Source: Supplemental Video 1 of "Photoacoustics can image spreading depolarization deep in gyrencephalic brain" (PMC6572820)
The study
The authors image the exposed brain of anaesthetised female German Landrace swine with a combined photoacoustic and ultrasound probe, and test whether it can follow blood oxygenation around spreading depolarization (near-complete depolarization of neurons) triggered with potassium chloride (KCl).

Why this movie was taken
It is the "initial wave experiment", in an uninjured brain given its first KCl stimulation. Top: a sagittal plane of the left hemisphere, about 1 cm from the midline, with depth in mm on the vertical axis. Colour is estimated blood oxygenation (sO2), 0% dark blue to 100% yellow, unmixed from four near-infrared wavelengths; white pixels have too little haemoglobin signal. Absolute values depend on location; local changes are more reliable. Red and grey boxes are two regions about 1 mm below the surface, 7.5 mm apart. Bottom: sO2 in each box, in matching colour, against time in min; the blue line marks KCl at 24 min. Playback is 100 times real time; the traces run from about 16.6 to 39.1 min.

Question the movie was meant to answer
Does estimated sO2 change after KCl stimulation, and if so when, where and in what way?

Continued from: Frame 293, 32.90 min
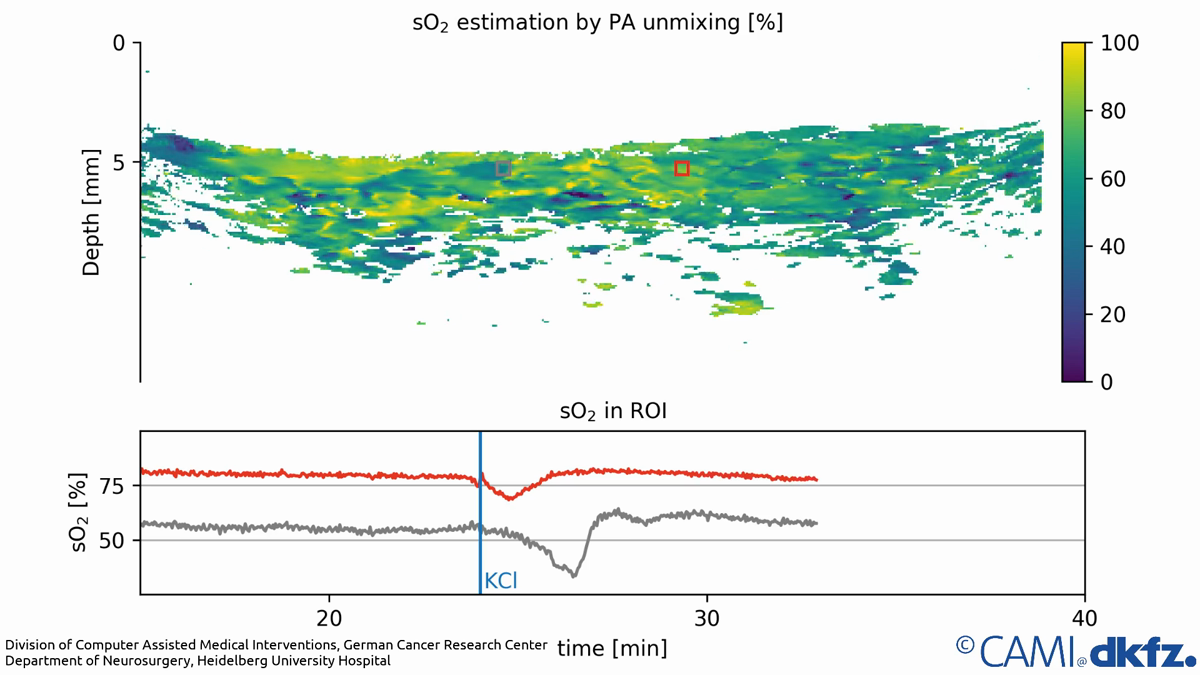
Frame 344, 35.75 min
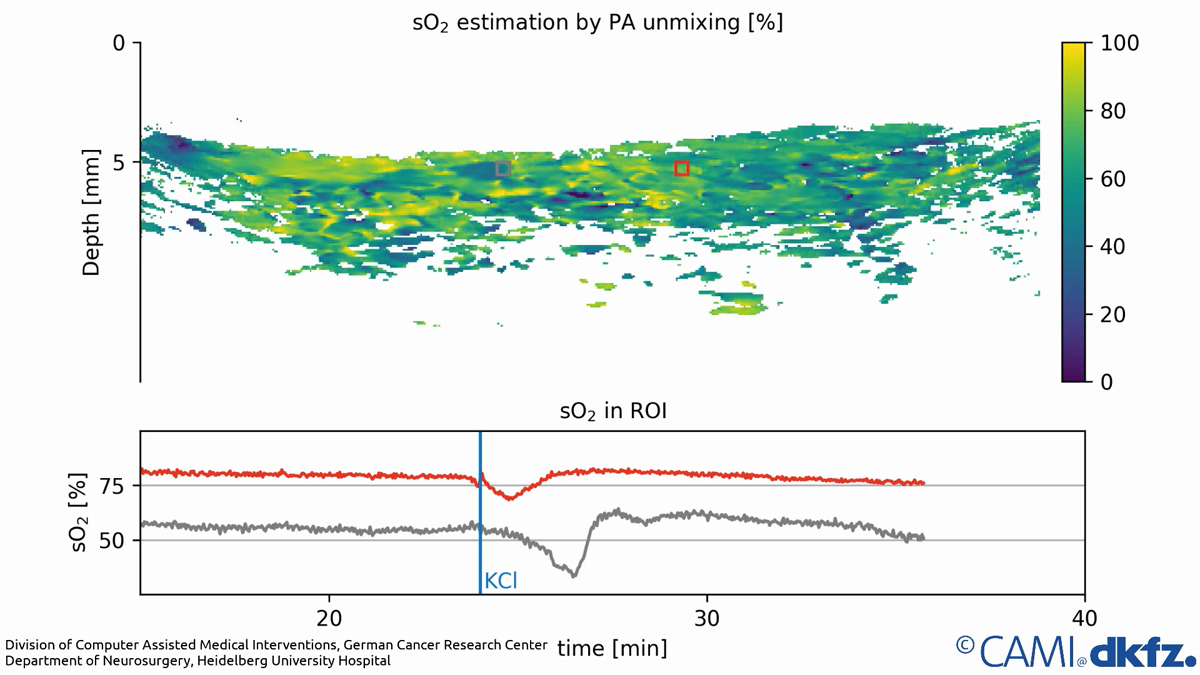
The cortex has now used up its post-wave oxygen surplus and much of it sinks below its starting level. Near the KCl site, sO₂ keeps easing, from about 77–78% to 76%, some 2–3 points below its level before contact. The distant region loses only a point or so until about 34.3 min, then drops from roughly 56% to 52% within a minute and nearly levels off near 51%, 3–4 points under its pre-KCl baseline. Poorly oxygenated tissue around it expands about threefold.

The step in the distant region is local, but the decline is not confined to it: several patches 4–10 mm beyond the KCl site, on the opposite side, are now about 4–6 points below their pre-KCl level, and about half of the millimetre-sized patches in the slice are more than 2 points down, while a few deeper ones gain. Widespread but uneven loss fits arterioles constricting into the prolonged low-flow phase known from other brains, often lasting an hour or more [PMC9714680, PMC7416967]. The absolute levels in the two regions are weaker evidence: the pre-KCl drift, extended to now, would reach almost the same values.

A second depolarization from the KCl site should have lowered the nearer region first, which is not seen. One starting elsewhere remains possible, since the first deep fall here also began with a gentle sag; a further plunge and rebound would reveal it.

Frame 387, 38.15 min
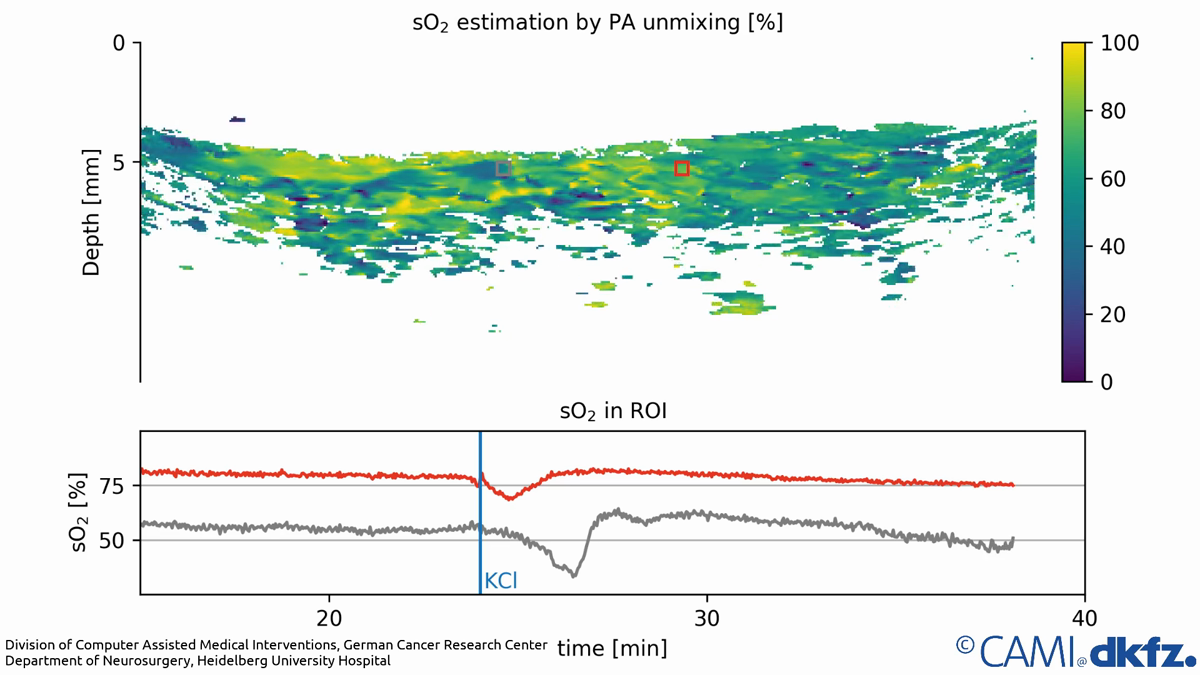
The cortex is drifting further into a low-oxygen state, most clearly in the distant region, where supply probably falls further behind use. There sO₂ holds near 51% until about 36.4 min, sags to roughly 46–47% by 37.6 min, then ticks up to 49–50% in the last seconds, too briefly to call recovery. The KCl-site region barely moves, from 76% to 75–76%, but the loss is broad: about 60% of the slice now lies more than 2 points below its pre-KCl level, nearly 3 points down on average and more than the slow pre-KCl drift would give.

At its low point, the distant region lies a few points below the extrapolated drift, while the nearer one does not, so a locally stronger arteriolar constriction on top of a general one is a reasonable guess. No deep plunge and rebound is seen, which weakens a second depolarization there but does not exclude it: in another recording of this study, repeat waves began with slow sags lasting minutes.

About 8 mm beyond the distant region, patches roughly 2–3 mm below the surface lose oxygenation steeply from about 36.9 min, by about 15 points. Delayed low flow or a separate local depolarization could explain them, but sO₂ estimates at depth are uncertain. The far-edge patch becomes better oxygenated at the end, so the loss is not uniform, and a purely systemic cause fits poorly.

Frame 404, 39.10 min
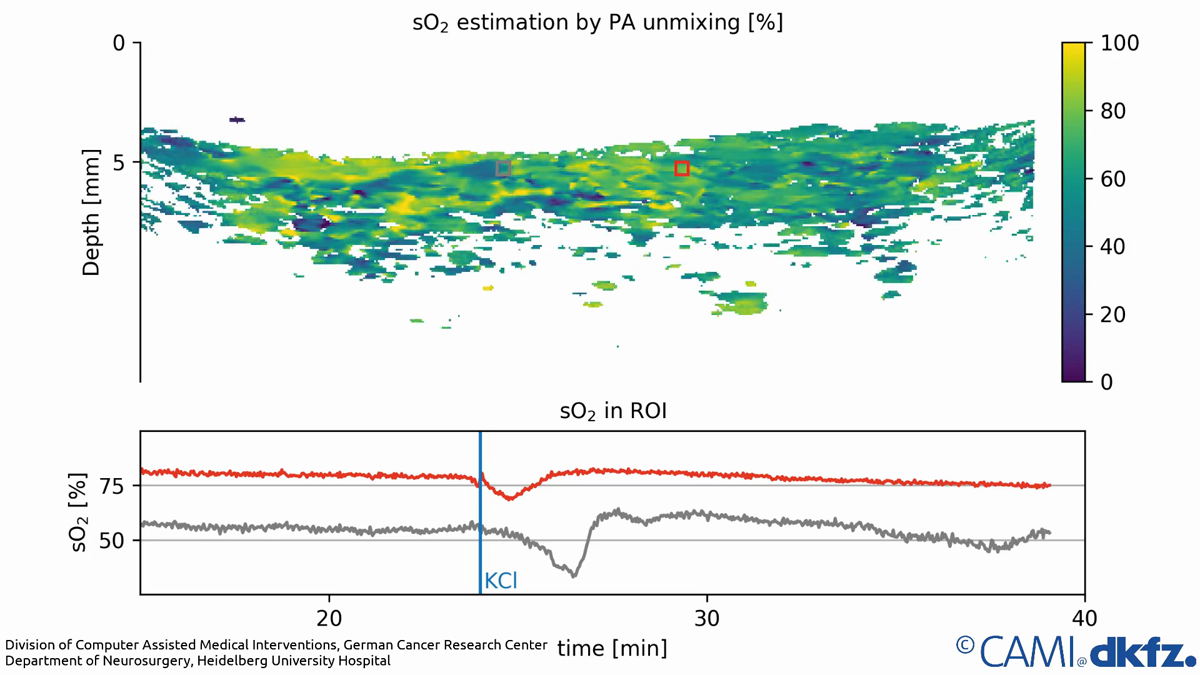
The distant cortex is regaining its oxygen balance, but most of the tissue is not. The distant region's sO₂ climbs from about 50% to 53–54%, nearly its pre-KCl level, while the KCl-site region stays near 75% and the slice as a whole remains about 3 points below its pre-KCl average. The rise has now lasted more than a minute, so it counts as recovery. About 8–9 mm beyond the distant region, one of the patches that had desaturated also regains about 9 points, while slightly deeper ones keep falling.

The local trough in the distant region, which reversed after a little over three minutes, is too short for prolonged low flow and fits a slow swing in arteriolar tone; the broad, lasting deficit fits low flow better, although instrument drift cannot be excluded. A second depolarization is less likely: in another recording of this study, each repeat wave ended with sO₂ rising by 20 points or more within about 1.2 min, against about 7 here, with no overshoot by the time the recording ends.

The firm result is therefore the first response: after KCl, oxygenation falls, recovers and overshoots, near the contact site first and later on both sides, about 1.7 min later at 7.5 mm. That delay supports spreading depolarization, although sO₂ alone cannot prove it.

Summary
Cortical oxygenation reflects blood supply minus use, and neurons spend much of that oxygen on pumping ions. Before KCl (16.6–23.7 min) both regions were nearly steady, drifting down by about two points. An object, probably the applicator, touched down above the nearer region around 23.8 min and was gone by 24.0 min, causing a brief dip that was probably optical or mechanical. The nearer region then fell from about 80% to 69% at 24.8 min and recovered to 80–82% by about 26 min. The low-oxygen band spread from there both ways: to 8–10 mm on the opposite side by about 26 min, and to the distant region, which fell to about 33–34% at 26.5 min, rebounded within about half a minute and overshot to 64%; patches 5 mm farther bottomed at about 27.4 min. This sequence fits a spreading depolarization: ion pumps raise demand, perhaps with arteriolar constriction, and dilation then restores supply. The surplus had faded across the slice by about 33 min, and the tissue then sank to about 3 points below its pre-KCl average by the end. The distant region dipped to roughly 46% near 37.6 min and recovered to 53–54%, while the nearer one eased to 75%.

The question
Yes, estimated sO₂ changes after KCl, and the movie shows this clearly. Both regions fall, recover and exceed their pre-KCl level, far beyond the earlier one-to-two-point wobble. The nearer trough comes about 0.8 min after KCl and the distant one 1.7 min later, 7.5 mm away, an apparent 4.4 mm/min; patches on the opposite side give about 4.2 mm/min, so the spread is outward in both directions. The 26.15 min frame is decisive, because the nearer region has recovered while the distant one is still falling; the complete traces at 32.90 min show both sequences. The cause is only partly answered: the delay supports spreading depolarization, but there is no electrical recording or control application, and one plane cannot fix the wave's path. The tissue response is also patchy, with little change between the two regions.

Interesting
The two regions respond differently: the nearer falls quickly by about 11 points and recovers more slowly, whereas the distant falls slowly by about 22 and rebounds abruptly. Vessel mix, or direct K⁺ action on arterioles near the contact site, could explain this. Tissue up to 5 mm from the nearer region bottomed almost together, as if K⁺ had wetted a patch that wide. The difference is clear, the cause uncertain; map many regions and add laser-speckle flow imaging.

The distant region begins sagging within about a minute of KCl, before its steep fall. Upstream vessels might constrict ahead of the wave, or neighbouring tissue might draw down shared supply. The far edge, some 13 mm beyond, began losing oxygenation even before KCl, so not every early decline belongs to the wave. Confidence is low to moderate; record direct-current potential and arteriolar diameter there, with saline as control.

After the surplus, about 60% of the tissue ends more than 2 points below its pre-KCl level, more than the earlier drift predicts. Prolonged low flow, known for an hour or more in other brains, could cause it; so could instrument drift. On top of this, the distant region dips from about 34 to 38 min and recovers by only about 7 points in 1.2 min. The repeat waves in this study's cluster recording rebound by 20 or more, so a swing in arteriolar tone is likelier than a second depolarization. Longer recordings with electrodes and flow measurement would separate these.

